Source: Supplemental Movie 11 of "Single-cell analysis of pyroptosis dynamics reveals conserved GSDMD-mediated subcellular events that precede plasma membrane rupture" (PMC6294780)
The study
The authors trigger pyroptosis, a lytic form of regulated cell death driven by inflammatory caspases, in primary mouse bone marrow-derived macrophages and follow single cells by live spinning disk confocal microscopy.

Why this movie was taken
It is the part of the description that deals with the nucleus. The macrophages carry a functional NLRP1b allele (B6 Nlrp1b+), which lets Bacillus anthracis lethal toxin (LeTx) trigger caspase-1-dependent pyroptosis. Upper row: mock-treated cell. Lower row: LeTx-treated cell. Left: differential interference contrast (DIC). Right: fluorescence, maximum intensity projection of a z-stack (planes 2 µm apart). Blue is Hoechst 33342, preloaded, which stains nuclear DNA. Green is Sytox Green in the medium, a DNA dye that enters cells only when the plasma membrane is permeable. One frame every 10 min; printed clock (read as h:min) 00:00 to 02:30, zero being the start of imaging. Scale bar 10 µm.

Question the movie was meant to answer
Do the shape, size and staining of the nucleus change after LeTx, and if so, when relative to Sytox Green uptake?

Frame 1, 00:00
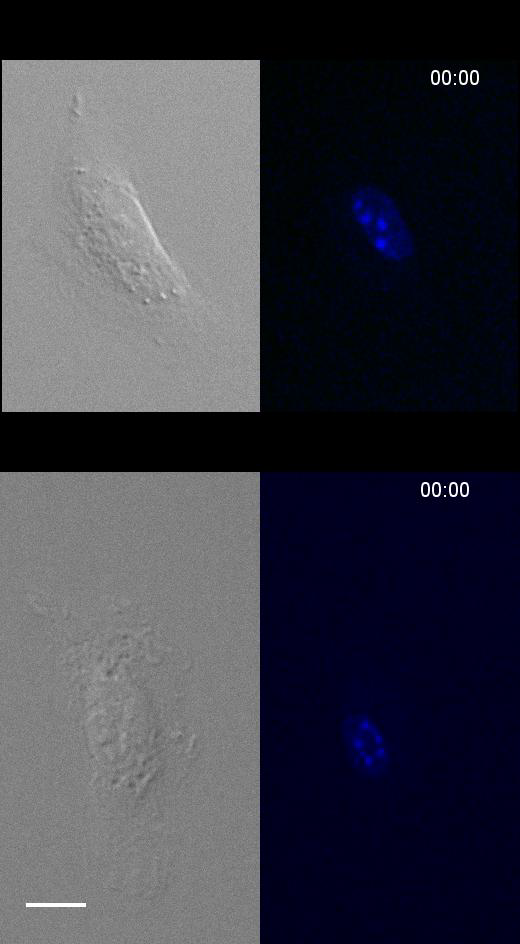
Two primary mouse macrophages are at rest, each enclosed by an intact plasma membrane, the barrier that pyroptosis destroys. In other work, the lethal factor protease of LeTx is delivered to the cytosol and cleaves NLRP1b. Proteasomal removal of the cleaved N-terminal part frees a C-terminal fragment that activates caspase-1 (PMC7857732), and caspase-1 cuts gasdermin D, whose N-terminal part forms pores in the plasma membrane. Ions and water then move through those pores, and the cell swells and often lyses. The experiment asks what happens to the nucleus along this path, with Sytox Green entry marking when the membrane becomes permeable to the dye.

Neither cell has reached that point, since no Sytox signal lies over either nucleus. Both are spread and elongated with granular, organelle-rich cytoplasm, and the LeTx-treated cell is especially flat, with thin, irregular margins. Both nuclei are smooth ovals, about 14 to 15 by 7.5 µm in the mock cell and about 11.5 by 7 µm in the treated cell, with Hoechst concentrated in several bright foci. These are chromocenters, clusters of AT-rich pericentromeric heterochromatin typical of mouse interphase nuclei, so they are not a sign of apoptotic condensation. In the treated cell they surround a Hoechst-poor area, probably a nucleolus. Any inflammasome signalling already under way would be invisible here, so this is the structural baseline.

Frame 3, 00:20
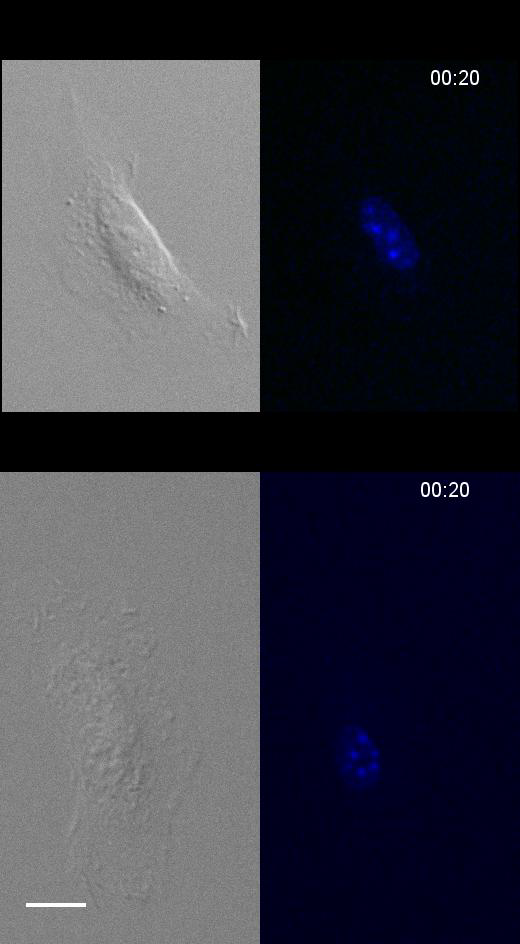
Both macrophages still behave as living, motile cells, and 20 min of imaging has not brought the LeTx-treated cell to membrane permeabilization. Neither nucleus shows Sytox Green signal. The treated cell stays flat and keeps reshaping its thin margins, with small folds appearing and fading. This is probably actin-driven ruffling, which needs ATP. It shows none of the swelling expected once ion and water balance fails, although a few early gasdermin pores, offset by membrane repair, could not be excluded.

The treated nucleus moves about 3.5 µm by 00:10 and then partly back, but keeps its oval outline, nearly its size, and the same ring of chromocenters around the presumed nucleolus, so it is being carried by cytoskeletal forces rather than condensing. The mock cell extends a process from one end, tipped by a small ruffle, and its nucleus travels at least as far, about 2 µm by 00:10 and then 4 to 5 µm in the other direction. Nuclear displacement is therefore ordinary macrophage motility, not a response to toxin.

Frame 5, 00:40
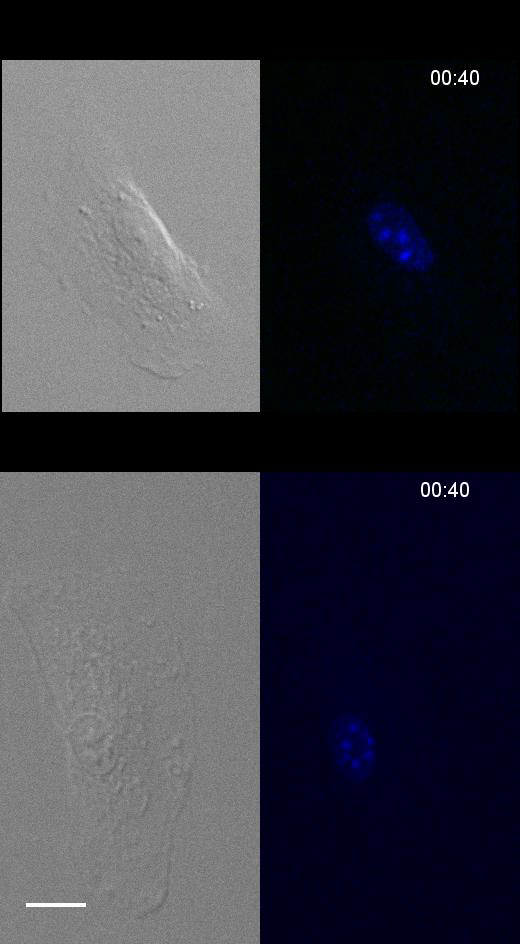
The LeTx-treated macrophage still keeps its membrane barrier and its motility, so any caspase-1 signalling has not yet led to Sytox Green entry. It pushes out a broad, thin sheet at one end by 00:30, then by 00:40 loses that prominent ruffle and shows a curved fold at the opposite end. Its side now runs straight, probably pulled taut by actomyosin between adhesions. This turnover argues against energy collapse, and no ballooning accompanies it.

The treated nucleus moves one way and then back by up to about 4 µm, with its chromocenters still ringing the Hoechst-poor centre. It stays about 12 µm long but is now about 8 µm wide rather than the initial 7, while its total Hoechst signal is unchanged. The nucleus is probably being pressed flatter as the cell thins, which is the opposite of condensation. Its envelope now stands out in DIC, with rounded structure inside that supports the nucleolus reading. The cell may be thinner there, though a focus shift could do the same.

The mock cell withdraws its ruffle-tipped process by 00:30 and raises a new ruffle along another margin, while its nucleus shifts and tilts slightly. Such remodelling therefore needs no toxin.

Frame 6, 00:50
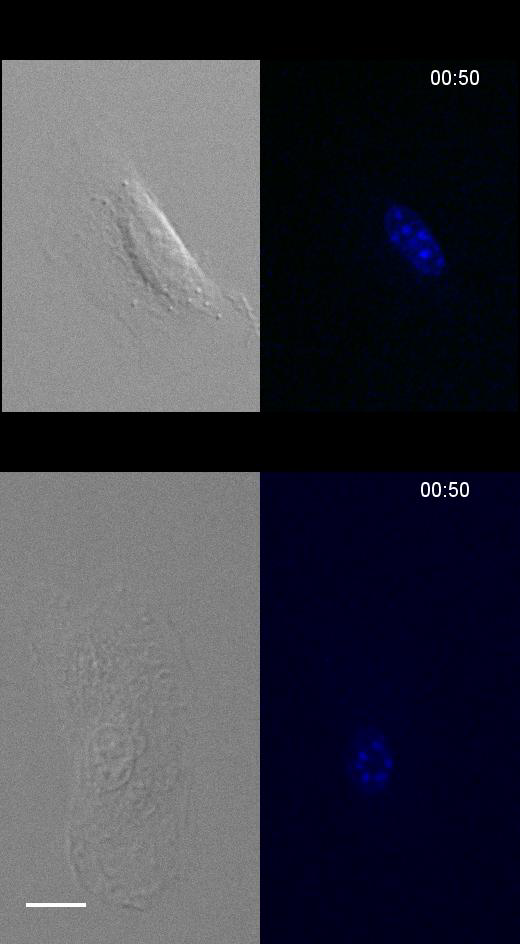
The LeTx-treated macrophage is still repositioning its nucleus and margins behind a membrane that excludes Sytox Green, so 50 min in, the lytic step has not begun. It releases the straight, taut side seen at 00:40, that corner retracts, and the opposite end becomes a broad, rounded lobe. This looks like adhesion turnover, and the low DIC relief argues against swelling.

The treated nucleus is carried about 4 µm toward the middle of the cell. The chromocenter ring also turns roughly 20° while the foci keep their order around the Hoechst-poor centre. The chromatin therefore moves as one unit, probably driven by cytoskeletal forces passed through the nuclear envelope, with no shrinkage or condensation.

The mock cell changes shape more: its body gathers along the straight edge, its old ruffle disappears, and a new ruffling process grows from one end. Its nucleus shifts about 2.5 µm and looks narrower, with more foci visible, probably through tilting or lateral squeezing. A modest narrowing alone thus cannot be taken as pyroptotic.

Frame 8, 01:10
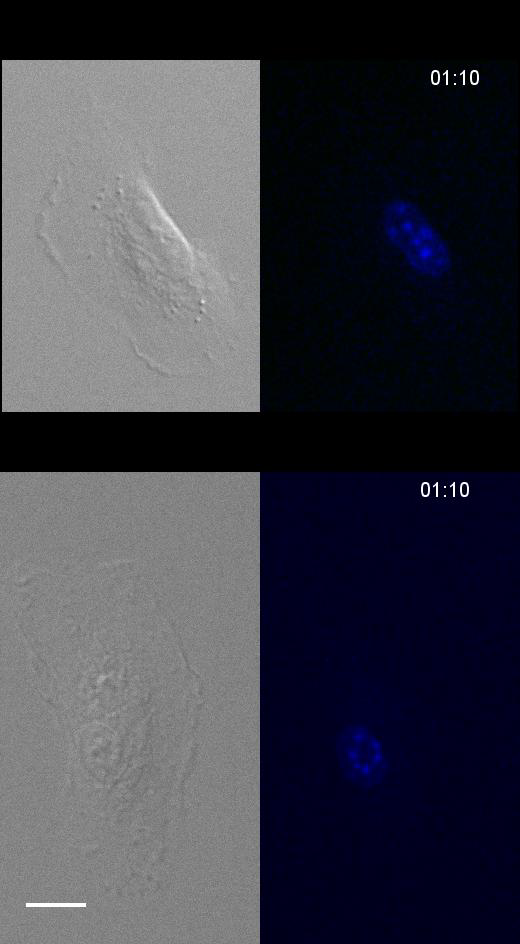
The LeTx-treated macrophage remains in its pre-lytic state at 70 min, still remodelling itself and still excluding Sytox Green. Its rounded lobe persists to 01:00, then narrows by 01:10 as a folded margin rises along one side and the opposite end spreads as a thin sheet. Local retraction paired with protrusion points to active actin and adhesion turnover rather than osmotic swelling, which would be expected to round the whole cell.

The treated nucleus drifts about 2 µm and stays close to 11.5 by 8 µm. Its chromocenter ring turns back the other way, by roughly 30 to 35° over the 20 min, which more than undoes the turn seen by 00:50 and leaves it only about 10° from its 00:40 orientation. The foci keep their order, so the nucleus is probably rocking as a unit under changing cytoskeletal drag, without condensing.

The mock cell withdraws its ruffling process by 01:00 and spreads a broad, ruffle-edged lamella on the side away from its straight edge. Its nucleus broadens slightly and gains a shallow indentation by 01:10, probably from cytoskeletal pressure, so mild nuclear deformation also occurs without toxin.

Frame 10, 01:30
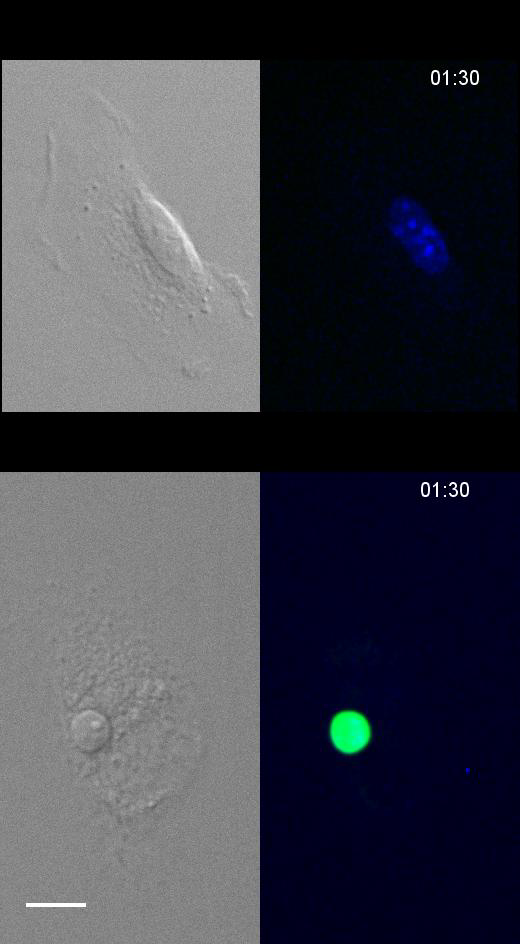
The LeTx-treated macrophage dies in this interval, and its nucleus is almost fully rounded while Sytox Green is only beginning to enter. By 01:20 the cell has lost its thin sheets and folded margin and its cytoplasm has turned coarsely granular. Its nucleus has gone from an oval about 11.5 by 8 µm to a near-circle about 8 by 7.5 µm, losing about a third of its projected area within 10 min. A very faint Sytox crescent, averaging about 1% of the signal at 01:30, already lies along the nuclear edge facing most of the cytoplasm. Rounding therefore ran far ahead of bulk dye uptake, but which began first is hidden within the interval.

Chromocenters remain distinct, though bunched toward that same side, and total Hoechst is unchanged, so this is not the collapse into dense masses typical of apoptosis. The nucleus was probably freed from the cytoskeletal tension that flattened it. A flat nucleus about 5 µm thick would become a ball of this width without losing volume, so volume loss is unproven. Ion and water flux through gasdermin pores could contribute.

By 01:30 Sytox fills the nucleus, whose area is a further 10 to 20% smaller. Its saturated signal largely masks Hoechst, so lost foci need not mean dispersed chromatin. A pale, rounded margin on one side may be ballooning membrane.

The mock cell keeps ruffling, with an oval, Sytox-negative nucleus.

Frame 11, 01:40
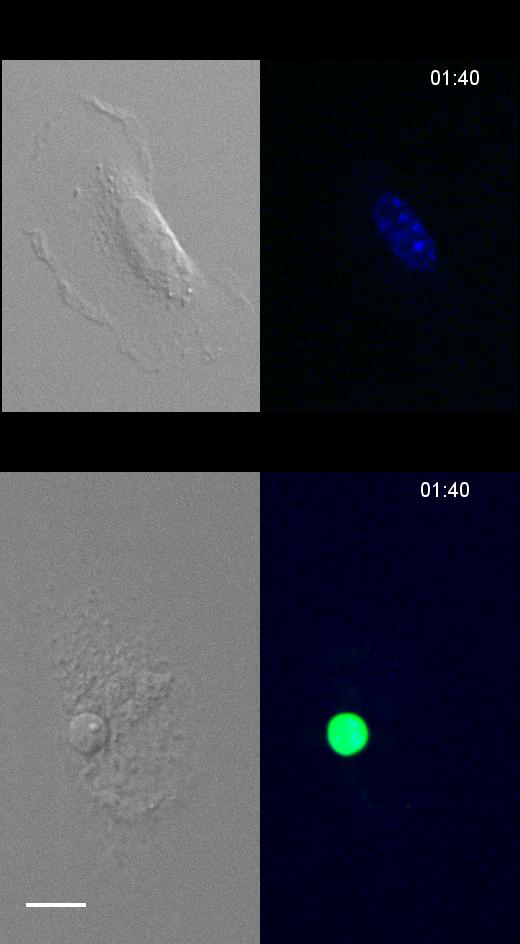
The LeTx-treated macrophage is now a dye-permeable, static corpse, and its nucleus has settled into a stable end state. The nucleus stays a near-circle about 7 µm across and moves only about 0.5 µm, so rounding and shrinkage in projection were complete by 01:30.

Sytox still fills the nucleus to a sharp border, which means the DNA is held in place, probably by the lamina and chromatin's own cohesion, even though small dyes pass freely. In other work, histone H2B is likewise retained by pyroptotic cells for hours (PMC10611922). Hoechst-richer patches persist mainly on one side, where the chromocenters had bunched, and this weakly argues against their dispersal. Faint signal over the cytoplasm could be Sytox binding RNA or mitochondrial DNA, or glare from the very bright nucleus. The granular remnant stays attached but shows no new ruffles. In other macrophages, movement stops as soon as gasdermin pores admit dye, whether or not the cell goes on to lyse (PMC5682879), so the stillness and the Sytox signal show death and permeability but not membrane rupture. The pale margin is less distinct, so ballooning remains unproven.

The mock cell withdraws one ruffle and spreads broad, ruffle-edged lamellae, while its oval, Sytox-negative nucleus travels about 2 µm.

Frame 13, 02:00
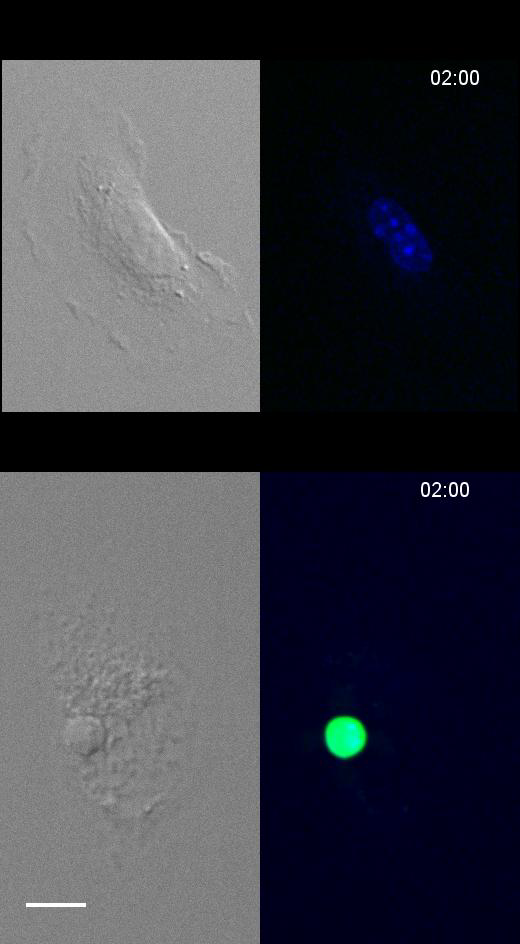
The dead macrophage's nucleus holds its end state: at least 30 min after Sytox filled it, it remains a near-circle about 7 µm across, shifting only about 0.5 µm. Its DNA neither spills out nor breaks into separate bodies, so there is no apoptosis-like nuclear fragmentation and the nuclear scaffold probably still confines chromatin. DNA cutting inside an intact nucleus would not be visible here. Hoechst-richer patches on the same side are now slightly clearer, which further supports surviving chromocenters, although the balance between the two dyes could also change their visibility.

In DIC, the small bright body inside the nucleus fades and the nuclear border softens by 02:00. Soluble nuclear material may be leaking out, but a slight focus shift could do the same. The granular cytoplasmic remnant barely moves.

The mock cell loses much of its broad ruffled margin and raises a new ruffle beside its straight edge. Its oval nucleus shifts and becomes mildly indented, still excluding Sytox, so imaging and Hoechst alone have not permeabilized this cell.

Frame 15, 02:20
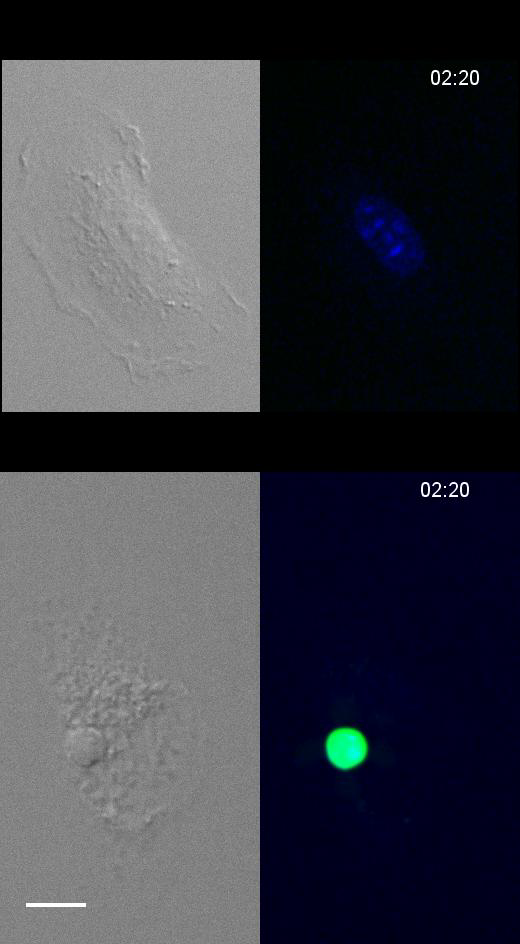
The dead macrophage does nothing further on its own. Fifty minutes after Sytox filled it, its nucleus is still a single near-circle about 7 µm across, with Hoechst-richer patches on the same side. The nucleus shifts about 2 µm, but the granular cytoplasmic remnant shifts with it in the same direction. The corpse is therefore displaced as one piece, by passive movement or stage drift, not by its cytoskeleton. The nuclear border stays distinct in DIC, giving no sign of progressive nuclear breakdown, though soluble proteins could still have leaked out.

The mock cell shows the opposite mechanical state. By 02:10 it pushes broad lamellae out past its body, with ruffles at their edges, and by 02:20 its bright straight ridge has faded as the cell flattens. Its nucleus loses the indentation and widens from about 8 to 9 µm, gaining about a fifth in projected area, probably pressed flat by spreading. Spreading can thus enlarge a nucleus in projection, which fits the idea that losing such tension contributed to nuclear rounding in the treated cell, but does not prove it. The mock nucleus still excludes Sytox. Its softer Hoechst foci may reflect focus or bleaching.

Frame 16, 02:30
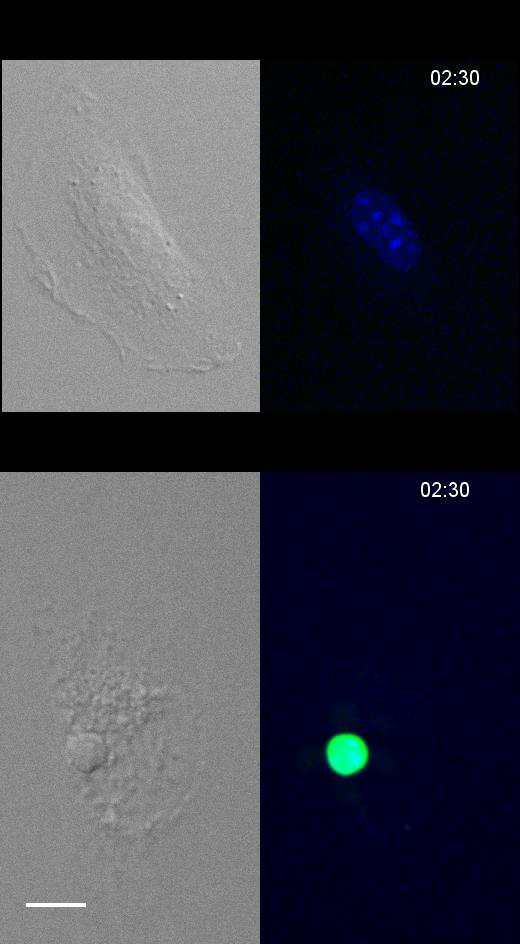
The LeTx-treated macrophage stays an inert corpse, and its nucleus shows no further response. Sixty minutes after Sytox filled it, the nucleus is still one near-circle about 7 µm across. It shifts about 1 µm with the granular remnant, again as passive displacement. Two Hoechst-richer patches stand out on the same side, probably surviving chromocenters. A faint curved margin beyond the remnant is clearer, perhaps residual membrane, though focus could reveal it.

The mock cell spreads one broad lamella with a continuous ruffled edge, loses the ruffle at its upper side and extends a thin process from that end. Its chromocenters are crisp again, so their softening at 02:20 was probably focus, not bleaching. Its nucleus is now at its widest, with over a third more projected area than at 00:00.

In this cell, then, the treated nucleus had rounded and lost most of its projected area change by 01:20, when Sytox was only a faint crescent, reached its final size as Sytox filled it by 01:30, and then stayed intact without apoptotic fragmentation. Ten-minute sampling and one cell per condition leave open which began first, the interval between them and their generality. Earlier passage of ions through gasdermin pores remains possible.

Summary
In other work, LeTx protease cleaves NLRP1b, caspase-1 becomes active, and gasdermin D forms plasma membrane pores that can lead to lysis. None of these molecules is visible here; the movie shows only their expected outcome. From 00:00 to 01:10 the LeTx-treated macrophage stayed flat, remodelled its margins, moved and rocked its oval nucleus, which broadened slightly, and excluded Sytox Green. By 01:20 it had lost its thin sheets and folds, its cytoplasm was coarsely granular, and its nucleus had gone from about 11.5 by 8 µm to a near-circle about 8 by 7.5 µm, with only a faint crescent of Sytox along one edge. By 01:30 Sytox filled the nucleus. The nucleus then remained a single round body about 7 µm across until 02:30, in an attached remnant that showed only passive displacement. The mock-treated macrophage ruffled and spread throughout, and its nucleus stayed oval and Sytox-negative, with passing indentations and a widening of over a third in projected area as the cell flattened. The treated nucleus probably rounded as cytoskeletal tension failed, possibly helped by ion and water flux through pores. Sytox reports permeability, so the moment of membrane rupture is not shown.

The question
Yes for change, and partly for order, in this cell. By 01:20 the nucleus had become round, lost about a third of its projected area, and bunched its chromocenters toward one side, with total Hoechst unchanged. Sytox was then only just detectable, at about 1% of its 01:30 level, which is easily missed by eye. By 01:30 Sytox filled the nucleus and the loss of area reached about 40%. Nuclear rounding therefore preceded bulk Sytox uptake, but both began between 01:10 and 01:20 as far as this display can show, so their order of onset is unresolved. In a flagellin-toxin-treated cell of the same study imaged every 3 min, rounding and a faint one-sided Sytox signal likewise first appear together, 3 min before full staining. In another LeTx-treated cell imaged every 3 min, the nuclear outline rounds in DIC a few minutes before Sytox is detectable. The frames to 02:30 show no fragmentation. Limits are one cell per condition, 10-min sampling, no measure of nuclear volume, and saturated Sytox signal that masks Hoechst. Earlier pores passing mainly ions are not excluded.

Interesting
1. Margin activity stopped and the cytoplasm coarsened in the same interval as nuclear rounding, with Sytox barely entering. Cytoskeletal collapse might release a flattened nucleus; in the mock cell, spreading had the opposite effect and widened the nucleus. Timing to within 10 min is fairly certain, cause is not. Image actin and nuclear height every 30 s with unsaturated Sytox, try latrunculin without toxin, and compare gasdermin D-deficient cells.

2. Hoechst-rich patches persisted on one side of the permeable nucleus to 02:30. Heterochromatin may survive death, held by the lamina or its own cohesion; in other work H2B is retained in pyroptotic cells (PMC10611922). Moderately sure, because Sytox may compete with Hoechst. Follow tagged HP1 or H2B together with lamin, without Sytox.

3. The first Sytox at 01:20 lay as a crescent on the nuclear side facing most of the cytoplasm, where the chromocenters had also bunched. Dye may arrive from that side, or simply show first where DNA is densest. The faint signal is fairly certain, its meaning is a guess. Image Sytox every few seconds with a uniform nuclear label. The nucleus had earlier rocked about 20° one way and 30° back, which is probably ordinary cytoskeletal drag.

